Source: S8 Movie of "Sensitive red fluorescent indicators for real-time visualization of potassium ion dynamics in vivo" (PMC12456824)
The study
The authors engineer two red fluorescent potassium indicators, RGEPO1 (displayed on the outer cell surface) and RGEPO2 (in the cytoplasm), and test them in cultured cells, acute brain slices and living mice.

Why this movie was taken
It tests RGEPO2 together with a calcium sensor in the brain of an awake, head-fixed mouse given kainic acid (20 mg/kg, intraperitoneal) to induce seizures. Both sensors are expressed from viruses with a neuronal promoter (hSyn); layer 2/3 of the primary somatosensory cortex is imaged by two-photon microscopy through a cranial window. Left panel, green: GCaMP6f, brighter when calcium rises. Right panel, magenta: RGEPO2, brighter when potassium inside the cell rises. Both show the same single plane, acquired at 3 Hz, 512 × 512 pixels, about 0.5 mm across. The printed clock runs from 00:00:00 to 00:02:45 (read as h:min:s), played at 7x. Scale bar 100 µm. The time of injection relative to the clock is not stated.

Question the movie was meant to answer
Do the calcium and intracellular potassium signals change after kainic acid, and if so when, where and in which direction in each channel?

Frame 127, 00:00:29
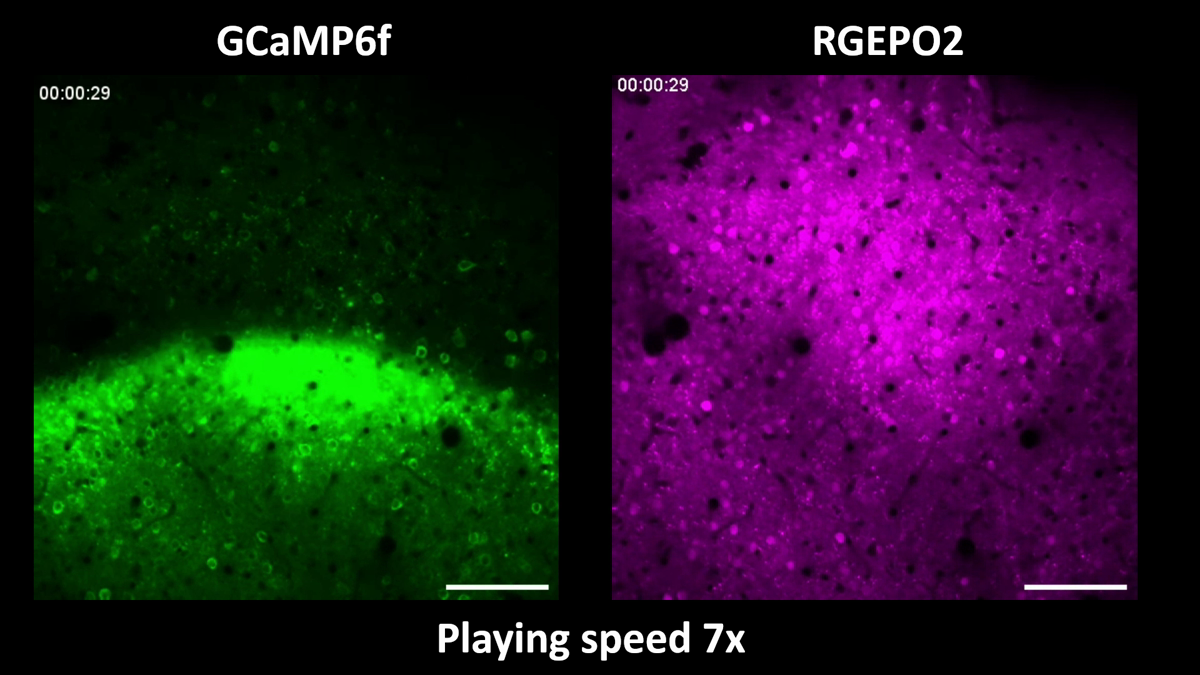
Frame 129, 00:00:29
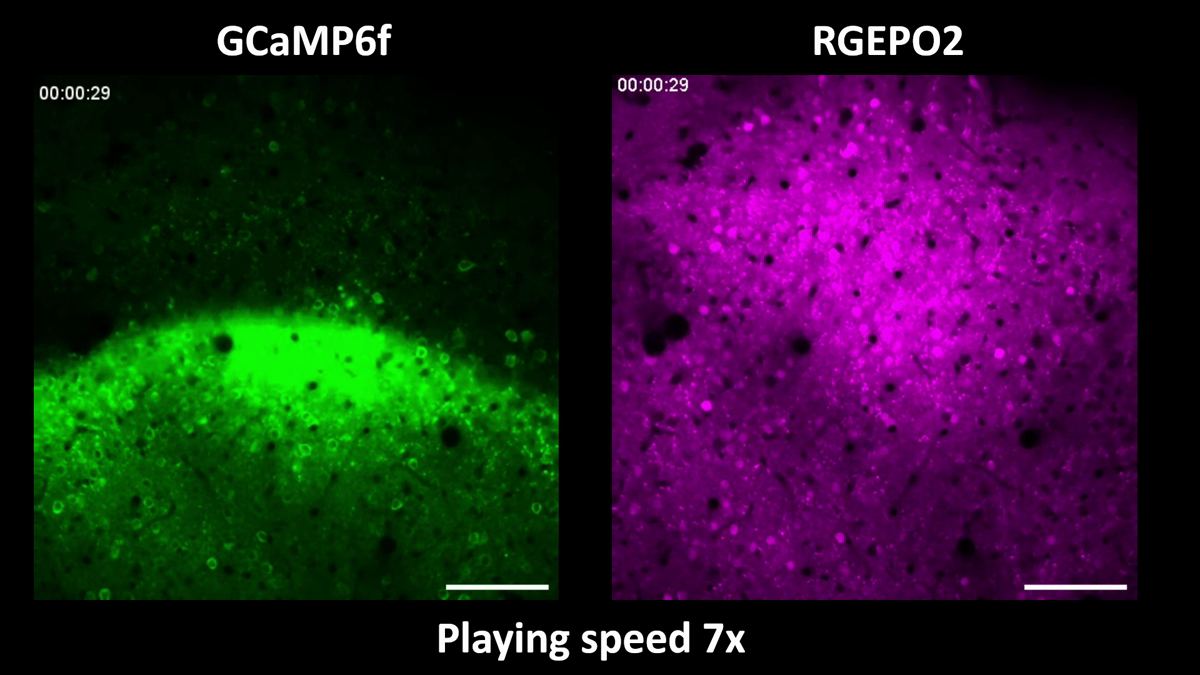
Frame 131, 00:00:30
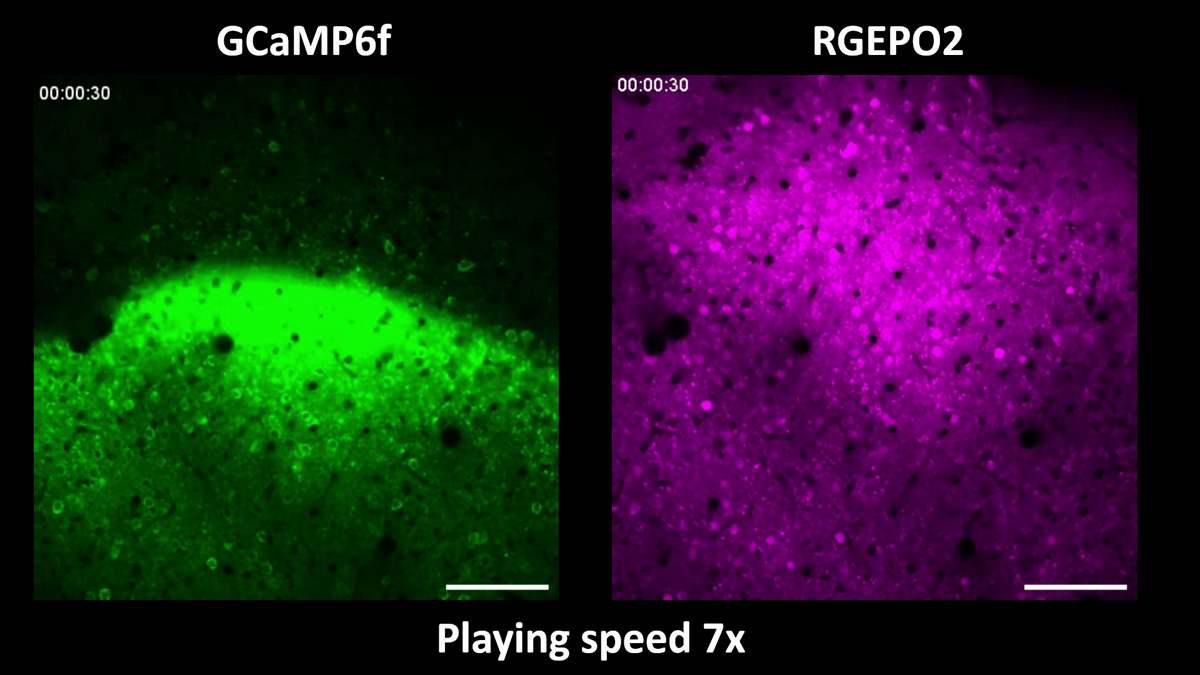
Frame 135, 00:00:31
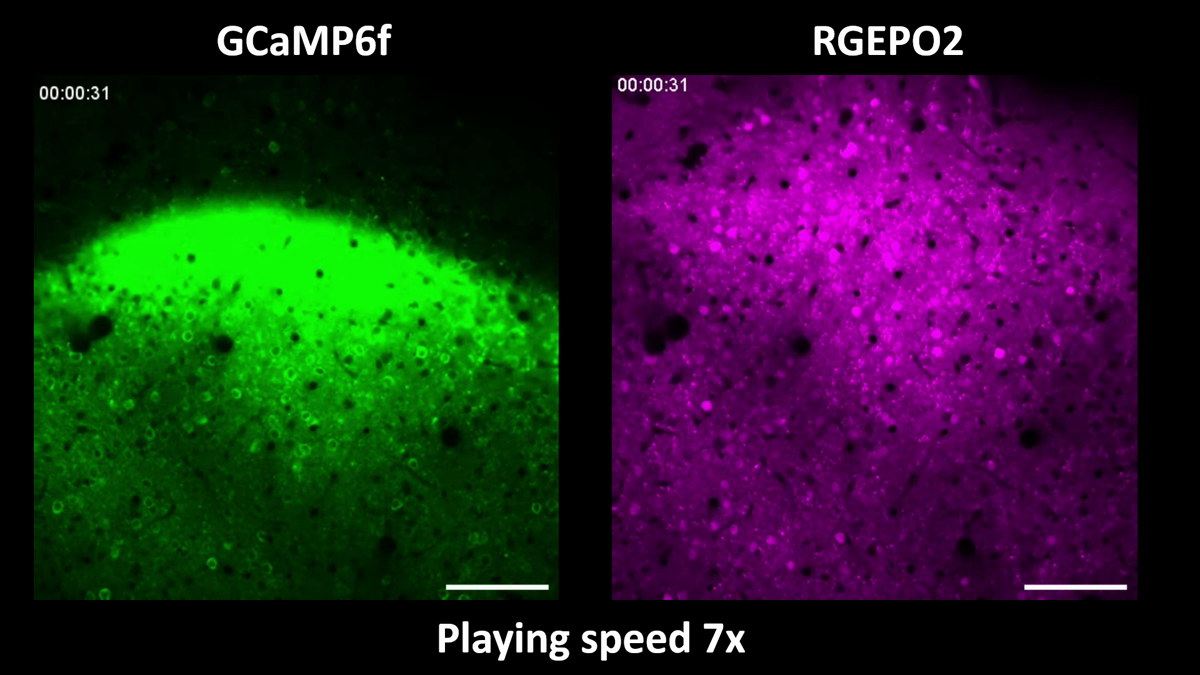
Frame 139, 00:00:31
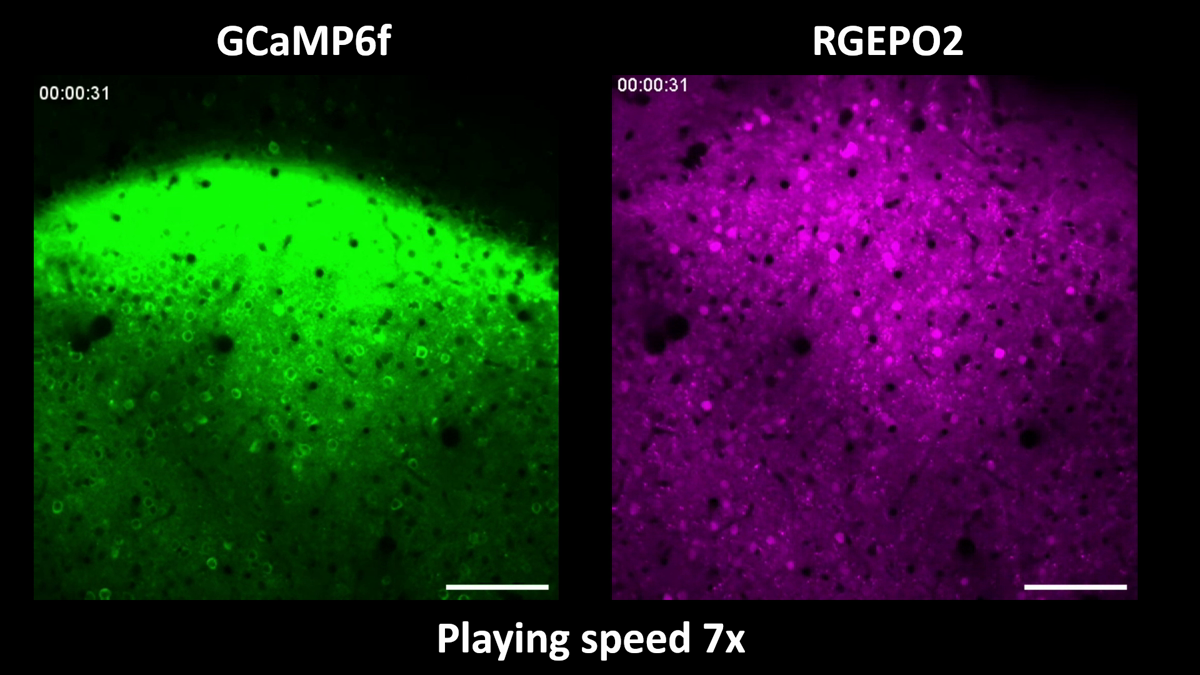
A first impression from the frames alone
Active neurons ahead of the wave seem to fall quiet before it reaches them, then some relight at its edge. Seen: at 0-23 s the central neuron is strongly bright in both focal arrangements the tissue alternates between. At 28 s the visible soma pattern matches the arrangement at 0, 9 and 11 s, yet this neuron is only a faint ring while the front is still roughly 90 µm away. Several other somata bright at 9-11 s are also faint or missing. By 29 s a few rings and puncta near the central neuron brighten just before being engulfed. This weakens my earlier view (note 3) that a depth jump explains the fading. RGEPO2 ahead of the front changed by only 1-2% by my earlier estimate, so a general optical loss is unlikely. Inference: feedforward inhibition or brief suppression ahead of the wave, followed by a short excitatory prodrome. Surround inhibition is known ahead of seizure fronts; whether it occurs here is untested.

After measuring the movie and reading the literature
Seizure neurons dim across view before the wave
Before a huge calcium wave sweeps across the cortex of a seizing mouse, about a third of the active neurons measured dim, starting several seconds before the wave enters view and in no order set by its edge, so a fading seizure fits better than a moving zone of inhibition, although neither cause was tested.

No field potential, interneuron label, wider field or seizure-free wave was available, so the cause of the dimming is untested. The dimming itself is seen.

Focus does not explain it. The potassium channel's texture shows the tissue switching between two depths, and frames 109-123 lie in nearly the same plane as frames 1-15 and 41-49. There the brightest neuron falls from about 175 to 78 grey levels while its red signal stays at 218-222 and the front is still about 97 µm away. In that plane, 15 of 68 active cells not yet reached have lost over 30%, against 2 of 68 in the control window. The median cell changes little. Dark levels are constant, so the display was not rescaled.

The dimming is not tied to the wave's edge in any consistent way. In the second plane 28 of 86 active cells fall below 0.7 before the front is visible, against 9 of 86 in the control comparison. Median onset is about 19 s; the front appears near 25 s. Onset in those 28 cells does not follow the order in which the wave later reaches them (rho 0.08). Distance trends have opposite signs in the two planes, though this test has limited power.

Some evidence points the other way. Loss steepens as the wave nears: 15 of 59 cells drop over 30% in frames 109-123, against 9 of 86 in an earlier step, although a little focus drift enters at the end. Four of 17 strongly dimmed cells fell only late. One form of the shallow-plane distance slope is just above zero. Suppression reaching beyond the half-millimetre field would look uniform and remains possible.

The better reading is a seizure waning before a spreading depolarization (inference). In the companion kainic acid movie, 138 of 166 active cells fall below 0.7 of seizure level before the wave, again in no order of arrival; 101 go below their level at the start of the clip. The paper describes its RGEPO1 wave as following seizure termination, and Fig 7C, 7E and S31A plot a fall, but it does not discuss it. S31C shows no fall, so the order is not universal. Rat electrode work finds cortical spreading depolarization about 5 s after brief seizures. What is left as new is the single-cell view in this movie and its companion.

Relighting is weak: 9% of 53 cells brighten about 0.9 s before arrival and 25% in the last frame, when neuropil is rising and focus has shifted.

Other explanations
1. Front-locked surround (feedforward) inhibition, about 13%. For: the late acceleration, the central neuron, and 25% of shallow-plane readings within 200 µm below half against 8% beyond. Against: reversed in the second plane (40% near, 74% far); within f109-123 loss does not depend on arrival (rho 0.06, n=59); decline begins before the front is visible. Inhibitory cells not identified.
2. Suppression reaching further than the 0.5 mm field, about 12%. It would look uniform here and fits an acceleration without distance dependence; at about 60 µm/s the front would be some 350-400 µm outside the field at 18-19 s (inference). Not testable in this field.
3. Change of arousal or movement, or ordinary fluctuation in a small active set, about 9%. The jolt at f107 comes after most onsets.
4. Focus only, about 5%. The 15 shallow decliners keep most of their red contrast (6.8 to 6.1) and the central neuron fades in a near-fixed plane; small plane drift may explain part of individual losses, and the 9 of 86 in control shows how much it or fluctuation can do.
5. Display rescaling, bleaching or codec: about 1%; dark levels and red are steady.

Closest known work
Nearest: PMC13607438 (opened at passages): rats, PTZ tonic-clonic seizures; after brief seizures frontal cortical SD begins 5.4 ± 6.0 s after termination. Same order; electrodes, no single cells, different drug. What is left as new: which individual neurons dim, and that onset in 28 cells is unordered by wave arrival.
PMC8044138 (opened at passages): systemic kainic acid seizures culminate in SD during or shortly after a burst; electrical, and SD ends the seizure.
PMC10809036 (opened at passages): awake two-photon L2/3 calcium imaging, PTZ, seizure and terminal spreading wave as separate events; no measurement of dimming just ahead found in the passages read.
PMC11913739 (opened at passages): reduced excitability within about 100 µm of a 4-AP seizure front; seizure front rather than SD.
PMC6462485 (opened at passages): interneuron inhibition ahead of ictal fronts in slices.

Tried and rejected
Focus only; display rescaling; regression to the mean (control windows and reverse selection). Front-distance regression: signs differ between planes; power is limited, since an injected 40% drop within 150 µm only moved the slope from 0.065 to 0.149. Pooled distance bins (0.69 near, 0.92 far) mix time with distance. My first draft said losses during the approach were no commoner than earlier, from a check at a stricter cut-off; with a 0.7 cut-off they are (15 of 59 against 9 of 86), so that argument is withdrawn. The first S7 script crashed and was redone. S7 pre-arrival rise (68 of 166 cells) was not counted as relighting because focus drifts then.

